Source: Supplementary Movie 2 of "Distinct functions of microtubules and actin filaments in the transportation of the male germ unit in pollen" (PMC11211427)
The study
The authors use fluorescent marker lines, drugs and mutants in Arabidopsis thaliana to ask how microtubules and actin filaments relate to transport of the male germ unit (the vegetative nucleus plus two sperm cells) during pollen germination and tube growth.

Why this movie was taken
It compares live pollen grains on germination medium without (upper row) or with (lower row) oryzalin, a microtubule-depolymerizing drug (1.5 µM). Magenta is mCherry-MBD, a microtubule marker; green is H2B-GFP, which labels the vegetative nucleus. In each row, left to right: magenta, green, merge. Confocal imaging; 0 s is 10 min after the grains were put on medium. Each row has its own clock in seconds; the last frame reads 960 s (upper) and 2010 s (lower), so the rows should not be assumed to be synchronised. Scale bars 5 µm. The thin magenta line framing some lower panels is not part of the pollen.

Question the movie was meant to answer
How are the microtubule marker and the vegetative nucleus arranged in the grain over time, and does either differ with oryzalin?

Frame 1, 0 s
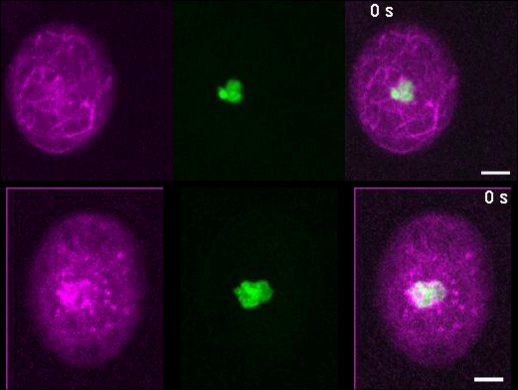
Each ellipsoid here is a pollen grain, a large vegetative cell that will grow the pollen tube and that carries two sperm cells inside its cytoplasm. Its vegetative nucleus travels with the sperm as the male germ unit, and on germination this cargo must leave the grain and enter the tube. In pollen generally, actin filaments drive most long-range transport, while the contribution of microtubules is less settled (PMC7921805). Oryzalin tests that contribution: it binds tubulin dimers and blocks their addition, so dynamic microtubules shrink away.

Ten minutes after reaching medium, neither grain has a visible tube. The untreated grain already holds a microtubule array: mCherry-MBD marks long, curved filaments and some thicker bundles, running through the grain and along its periphery, with a modest haze over the nucleus. In the oryzalin grain the marker shows no clear filaments, only cytoplasmic haze, scattered puncta and a concentration at the nucleus about twice as strong, above its surroundings, as in the untreated grain. The drug has probably removed most polymer, leaving unbound reporter, with the puncta being short remnants or marker aggregates.

In both grains the vegetative nucleus, reported by H2B-GFP, is lobed and lies near the middle of the grain, so its starting position does not obviously require a filamentous array. The sperm cells are unlabelled, so only the nucleus can be followed.

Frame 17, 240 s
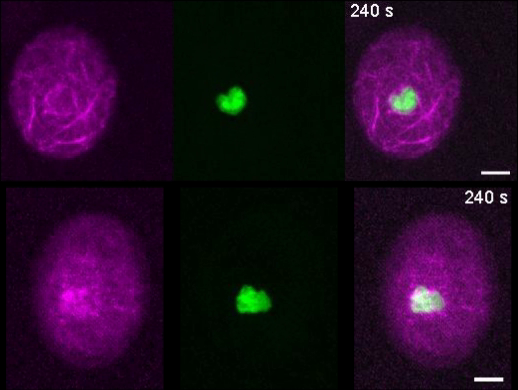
The untreated grain is rebuilding its microtubule array rather than holding it fixed. The kinked bundle near one end has given way over minutes to longer, straighter bundles that sweep past the nucleus and along the periphery. Growth and shrinkage, sliding and bundling could all contribute, and at this sampling they cannot be told apart. mCherry-MBD now also outlines the vegetative nucleus, with filaments curving around a dimmer centre. This suggests that microtubules are gathering at the nuclear surface, although a small focal shift could also have exposed a cage that was already there.

In the oryzalin grain no array recovers. Between about 30 and 180 s some puncta line up as a short beaded row between the nucleus and the flank, perhaps the remains of one bundle or marker riding on another structure. By 240 s that row and most other puncta have faded into diffuse signal, which fits the loss of remaining short polymer, though bleaching or defocus may add to it. The reporter stays concentrated at the nucleus without resolving into filaments.

Both nuclei change shape and shift by only about a micrometre, so small nuclear movements continue without a visible array. Neither grain has formed a tube.

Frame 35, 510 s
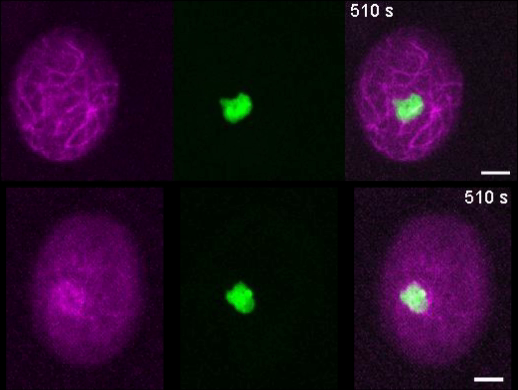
The untreated grain keeps remodelling its microtubules without losing polymer overall. The long bundle at one end persists to about 420 s, while oblique, branching-looking bundles form beside it from about 390 s and replace it by 450 s. By 510 s, mCherry-MBD marks a wavy, looped network through much of the grain. Bending may reflect forces from cytoplasmic flow or motors, but growth and shrinkage could also replace the older bundles. The ring around the vegetative nucleus becomes hard to distinguish, which weakens the earlier idea of steady gathering there: the cage may be transient or have left the focal plane.

In the oryzalin grain, the marker becomes still more uniform, and its concentration at the nucleus persists but fades, with no array regrowing. Its nucleus nevertheless passes through angular, rounder and lobed shapes and drifts between one and two micrometres toward one side, after allowing for the grain's own shift. The untreated nucleus moves about one micrometre. Such local movement therefore does not need a visible microtubule array; actin is a plausible driver, though unlabelled here. In Arabidopsis pollen tubes, for comparison, oryzalin leaves lipid-droplet traffic nearly unchanged whereas actin inhibitors slow it (PMC10346980). Neither grain has a tube.

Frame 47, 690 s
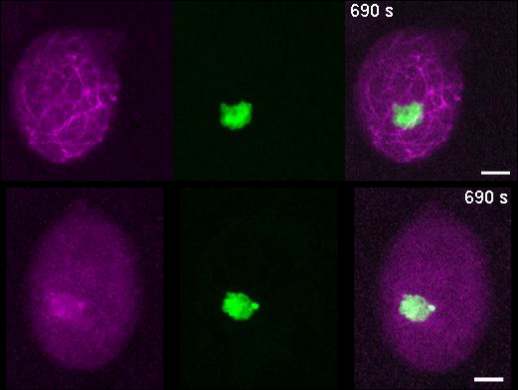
Both grains now appear to be germinating: the cell wall is yielding at one site, so turgor and exocytosis can push out a tube. In the untreated grain a faint bulge appears at one shoulder by about 600 s and stands some 3 µm out by 690 s. The oryzalin grain forms a small pointed bump at one end between 660 and 690 s, so starting an outgrowth probably does not require a visible microtubule array. Similar timing in one grain each says little about rate.

In the untreated grain, bundles become prominent along the flank below the bulge, and a long oblique bundle then forms beside the nucleus. mCherry-MBD in the bulge itself is dim and unresolved, so filaments are not visibly leading outgrowth.

Neither vegetative nucleus moves toward its exit; the untreated one shifts another micrometre or so away, some 2.5 µm in all since the start. The oryzalin nucleus progressively extends a small H2B-GFP-positive knob sideways after about 600 s. Local pulling, perhaps by actin, could deform it, although a rotating pre-existing lobe would look similar. An untreated germinating grain filmed in the same study, with an actin marker, carries a similar compact knob on its nucleus, so the knob is not by itself a drug effect.

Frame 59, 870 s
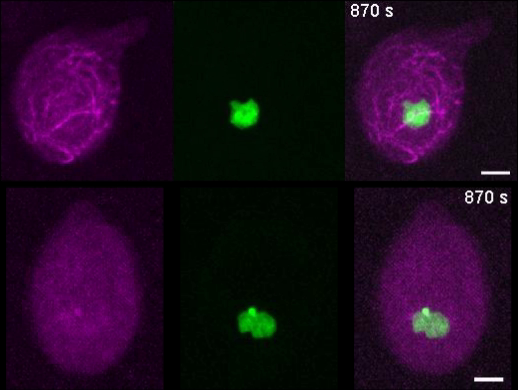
The untreated grain is now extending a true pollen tube: the shoulder bulge becomes a narrow tube several micrometres long, growing at roughly 1.5 µm per minute. Its mCherry-MBD signal stays dim and mostly unresolved, while the grain keeps a dense array, including a long bundle crossing at the nucleus and a curled one opposite the tube. Most visible polymer thus remains behind the growing tip. The vegetative nucleus drifts steadily by about 1.5 µm, ending slightly nearer the exit but still deep in the grain.

The oryzalin grain turns its bump into a cone but gains only about a micrometre by 780 s and then stalls, though one grain cannot show that the drug arrests outgrowth. Its nucleus moves farther, 3–4 µm sideways and away from the cone, while becoming elongated and bilobed. The H2B-GFP knob swings through about a quarter turn to face the cone, so the earlier extension was probably at least partly rotation. Cytoplasmic flow or actin could drive this movement, without visible microtubules but also without direction toward the exit. That direction is not peculiar to the drug: in the actin-marked untreated grain mentioned above, the nucleus also moves several micrometres away from its emerging tube. As the oryzalin nucleus leaves its place, the perinuclear mCherry-MBD excess drops to under half, without disappearing; one faint focus overlaps the knob, possibly residual marker or bleed-through.

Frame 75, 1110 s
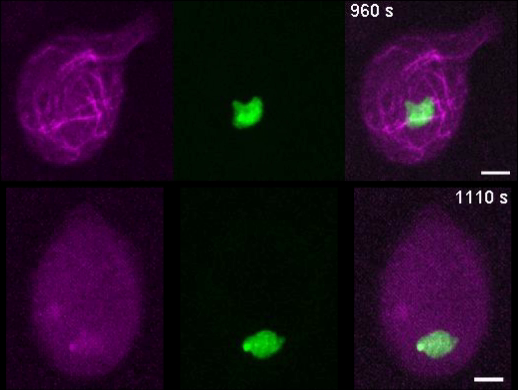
The untreated grain is reorganising its microtubules as its tube lengthens slightly. Through its last time point, 960 s, mCherry-MBD marks a thick bundle near the tube base and, for the first time, fine strands that seem to run along the tube's flank. The array may therefore be extending into the tube shank behind the tip. The vegetative nucleus becomes notched, with two projections facing the tube half of the grain, but barely advances; local pulling or rotation could explain that shape.

In the oryzalin grain, followed to 1110 s, the outgrowth remains a stalled cone. Its nucleus retreats another 3 µm or so, more than half of it after 1050 s, while the knob swings over the nuclear body to point sideways by 990 s. Such turning suggests shifting cytoplasmic forces, possibly actin-based, without sustained pull toward the exit.

The mCherry-MBD focus follows the knob, fitting nucleus-bound marker or bleed-through. A second faint patch, away from the nucleus, emerges from about 930 s and cannot be bleed-through from H2B-GFP. It lies close to where the nucleus sat at about 700 s, so it may be perinuclear material left behind. It may instead be marker on residual polymer or an unlabelled sperm cell; in Arabidopsis pollen tubes a tubulin marker shows a microtubule cage around the sperm (PMC7921805).

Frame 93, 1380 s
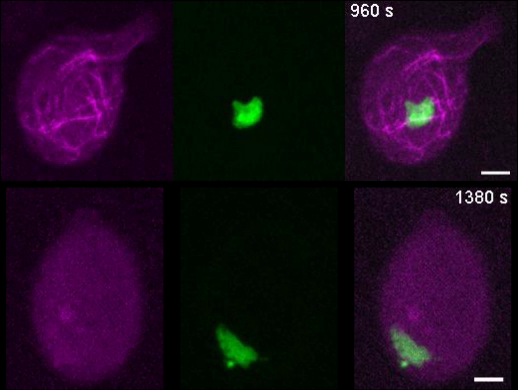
The oryzalin grain's vegetative nucleus is still being moved and deformed, but not into the exit. It first settles about 2 µm farther toward the rear, then between 1320 and 1380 s sweeps roughly 5 µm sideways, and slightly forward, and is drawn into a wedge along the flank. mCherry-MBD shows no filaments, so this sudden, fast shift needs no visible array; actin-based pulling or cytoplasmic flow is probable. The outgrowth stays a short, blunt nub.

The H2B-GFP knob changes sides and looks nearly separate from the main body at 1320 s, so it probably moves partly on its own, as a tethered lobe or a detached fragment, rather than just being carried by whole-nucleus rotation as I suggested. A thin H2B-GFP strand also trails from the nucleus, but from the side away from the knob, so it is not the knob's tether. In an untreated pollen tube filmed in the same study the nucleus likewise bears thin strands and a compact body that can stand apart from it. The knob's mCherry-MBD focus follows until 1350 s and dims at 1380 s as the knob's H2B-GFP dims too.

The separate mCherry-MBD patch moves only about 2 µm, toward the midline while the nucleus sweeps toward the flank; its identity remains open. The untreated record ended at 960 s, so it offers no comparison here.

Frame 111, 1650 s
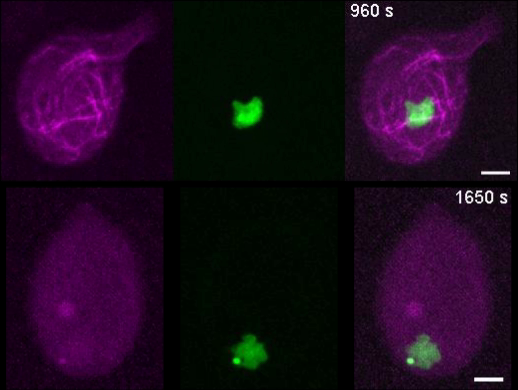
The oryzalin grain keeps pulling and reshaping its vegetative nucleus in the rear half, without carrying it to the exit. The flank wedge first slides about 2.5 µm forward by 1410 s, then rounds up by 1500 s, as if local tension were released, and settles back about 4 µm toward the rear. By 1650 s the nucleus is irregularly lobed and only 2–3 µm back toward the midline. mCherry-MBD still shows no filaments.

The H2B-GFP knob moves more than the body. At 1500 s it is stretched into a bright rod joined to the nucleus by a thin strand, then within a minute it lies close against the opposite side. This visible join favours the tethered-lobe reading and suggests a point force, possibly from actin, that drops off or changes direction. The mCherry-MBD focus returns, elongating with the rod and dimming with the knob, and it has not faded along with the grain's general mCherry-MBD signal, so bleed-through from dense H2B-GFP becomes more likely.

The separate mCherry-MBD patch stays nearly still and becomes more compact. It is evidently not rigidly coupled to the nucleus, though this does not rule out a sperm cell. The outgrowth changes little and does not measurably lengthen, so it remains stalled and is still no tube.

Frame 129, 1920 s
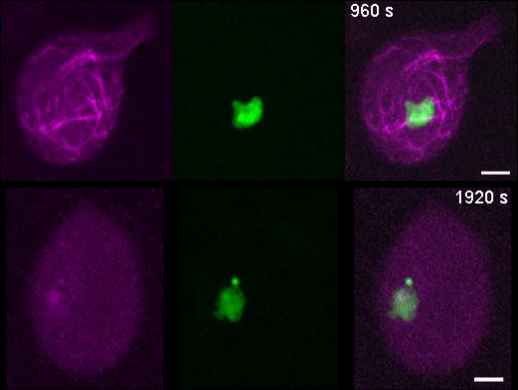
The oryzalin grain now makes its largest move of the vegetative nucleus toward the exit so far. Until 1860 s the nucleus stays near the rear and changes shape, while its H2B-GFP knob works round from the rear, along the flank, to the side facing the outgrowth. By 1920 s the nucleus has run about 7 µm forward along the flank, in two steps of about 3.5 µm per 30 s, with the knob leading on a thin neck. This order suggests pulling through the knob, probably by actin, though streaming could carry both. mCherry-MBD shows no filaments, so fast transport does not require a visible array.

The nucleus only regains the middle of the grain, and the outgrowth is still no tube, so this may be another wandering excursion rather than sustained delivery. Microtubules might normally restrain such swings, but the evidence is weak: the untreated nucleus here was steadier only over a shorter record, and the nucleus of the actin-marked untreated grain drifted about 7 µm in 14 min.

The neck reaches the separate mCherry-MBD patch at 1890 s, before the nuclear body arrives. The patch shifts 2–3 µm, and by 1920 s it lies over the nucleus. That is compatible with an unlabelled sperm cell linked to or rejoining the nucleus, or with chance overlap.

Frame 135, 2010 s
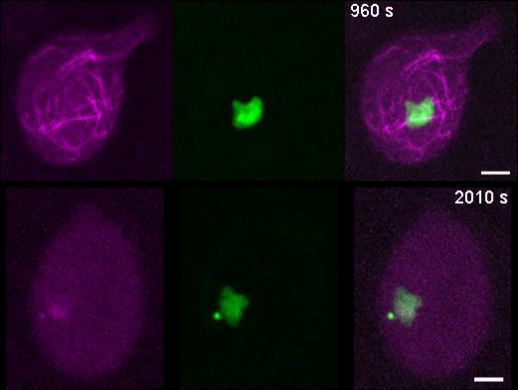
The oryzalin grain does not sustain its nucleus's forward run: over 90 s the vegetative nucleus stays within about a micrometre of its place beside the flank, changing from rounded to star-shaped. Meanwhile the H2B-GFP knob draws close to the nucleus, stands off across a dark gap at 1980 s, then swings about 6 µm rearward to the flank side by 2010 s. Because the nucleus does not follow, I should weaken my idea that pulling through the knob drove the run. Any tether must be slack or too thin to see, and local flow or actin could act on the knob separately.

The faint mCherry-MBD focus tracks the knob, still fitting bleed-through or bound marker. The larger patch stays over the nucleus, modestly favouring association, though its identity is open. No filaments return.

By its last frame this grain has moved its nucleus vigorously but without lasting direction, and has made no tube. The untreated grain's nucleus had not entered its tube by 960 s either, so the movie cannot show whether oryzalin blocks delivery.

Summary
A pollen grain must extend a tube and send its vegetative nucleus, with two sperm cells, into it. In the untreated grain, mCherry-MBD marks a dense microtubule array that is continually remodelled: kinked bundles at 0 s, longer bundles at 240 s and a looped network by 510 s. A bulge appears at about 600 s and becomes a tube by 870 s. At 960 s a thick bundle lies near the tube base and fine strands probably enter the shank, while the H2B-GFP nucleus, now notched, remains in the grain.

The oryzalin grain starts with haze, puncta and marker concentrated at the nucleus. The puncta fade by 240–510 s and no array returns. A bump forms at 660–690 s but stalls as a short cone after about 780 s. After about 700 s the nucleus moves toward the rear, sweeps sideways by 1380 s, then runs about 7 µm forward by 1920 s and stays there. Actin or streaming probably moves it, but neither was imaged.

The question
The movie answers partly. Microtubule arrangement differs clearly: the untreated grain has filaments and bundles at every time point (0, 510, 960 s), sometimes curving around or crossing the nucleus, whereas the oryzalin grain has none clearly resolved (0–2010 s), only early puncta, a perinuclear concentration that fades to under half by 870 s, and later patches. Both nuclei start near the middle. The untreated nucleus shifts only about 3 µm by 960 s, mostly away from its tube; the oryzalin nucleus wanders toward the rear (1110, 1650 s) and back to the middle (2010 s). The nuclear difference is suggestive only, because there is one grain each, the untreated record is shorter, and the fastest wandering follows 960 s. An untreated grain in a companion movie, with an actin marker, also moved its nucleus about 7 µm away from its exit within 840 s. Neither nucleus enters a tube here, so delivery remains untested.

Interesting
First, the oryzalin nucleus makes fast, reversing excursions, up to about 7 µm in a minute. Microtubules might normally restrain or orient actin-driven movement. Confidence is high for movement without a visible array, low for restraint. Track many grains for equal times, with oryzalin, latrunculin B or both, and an actin marker.

Second, a compact H2B-GFP knob swings around that nucleus, sometimes joined by a thin strand (1500 s) and sometimes apparently separate (1980 s). Similar knobs occur on untreated nuclei in the companion movies, so it is probably not caused by oryzalin. It could be a tethered lobe pulled locally, or a detached fragment. Confidence is high that it moves partly independently, low on its identity. A nuclear-envelope marker with fast z-stacks, and photobleaching the knob, would test continuity.

Third, an mCherry-MBD patch emerges from about 930 s, near where the nucleus had been, stays nearly still, is touched by the nuclear neck at 1890 s and overlaps the nucleus by 1920 s. It could be residual polymer, left-behind perinuclear material or a sperm cell. Confidence in any identity is low. Add a sperm marker, tubulin immunostaining and oryzalin washout.

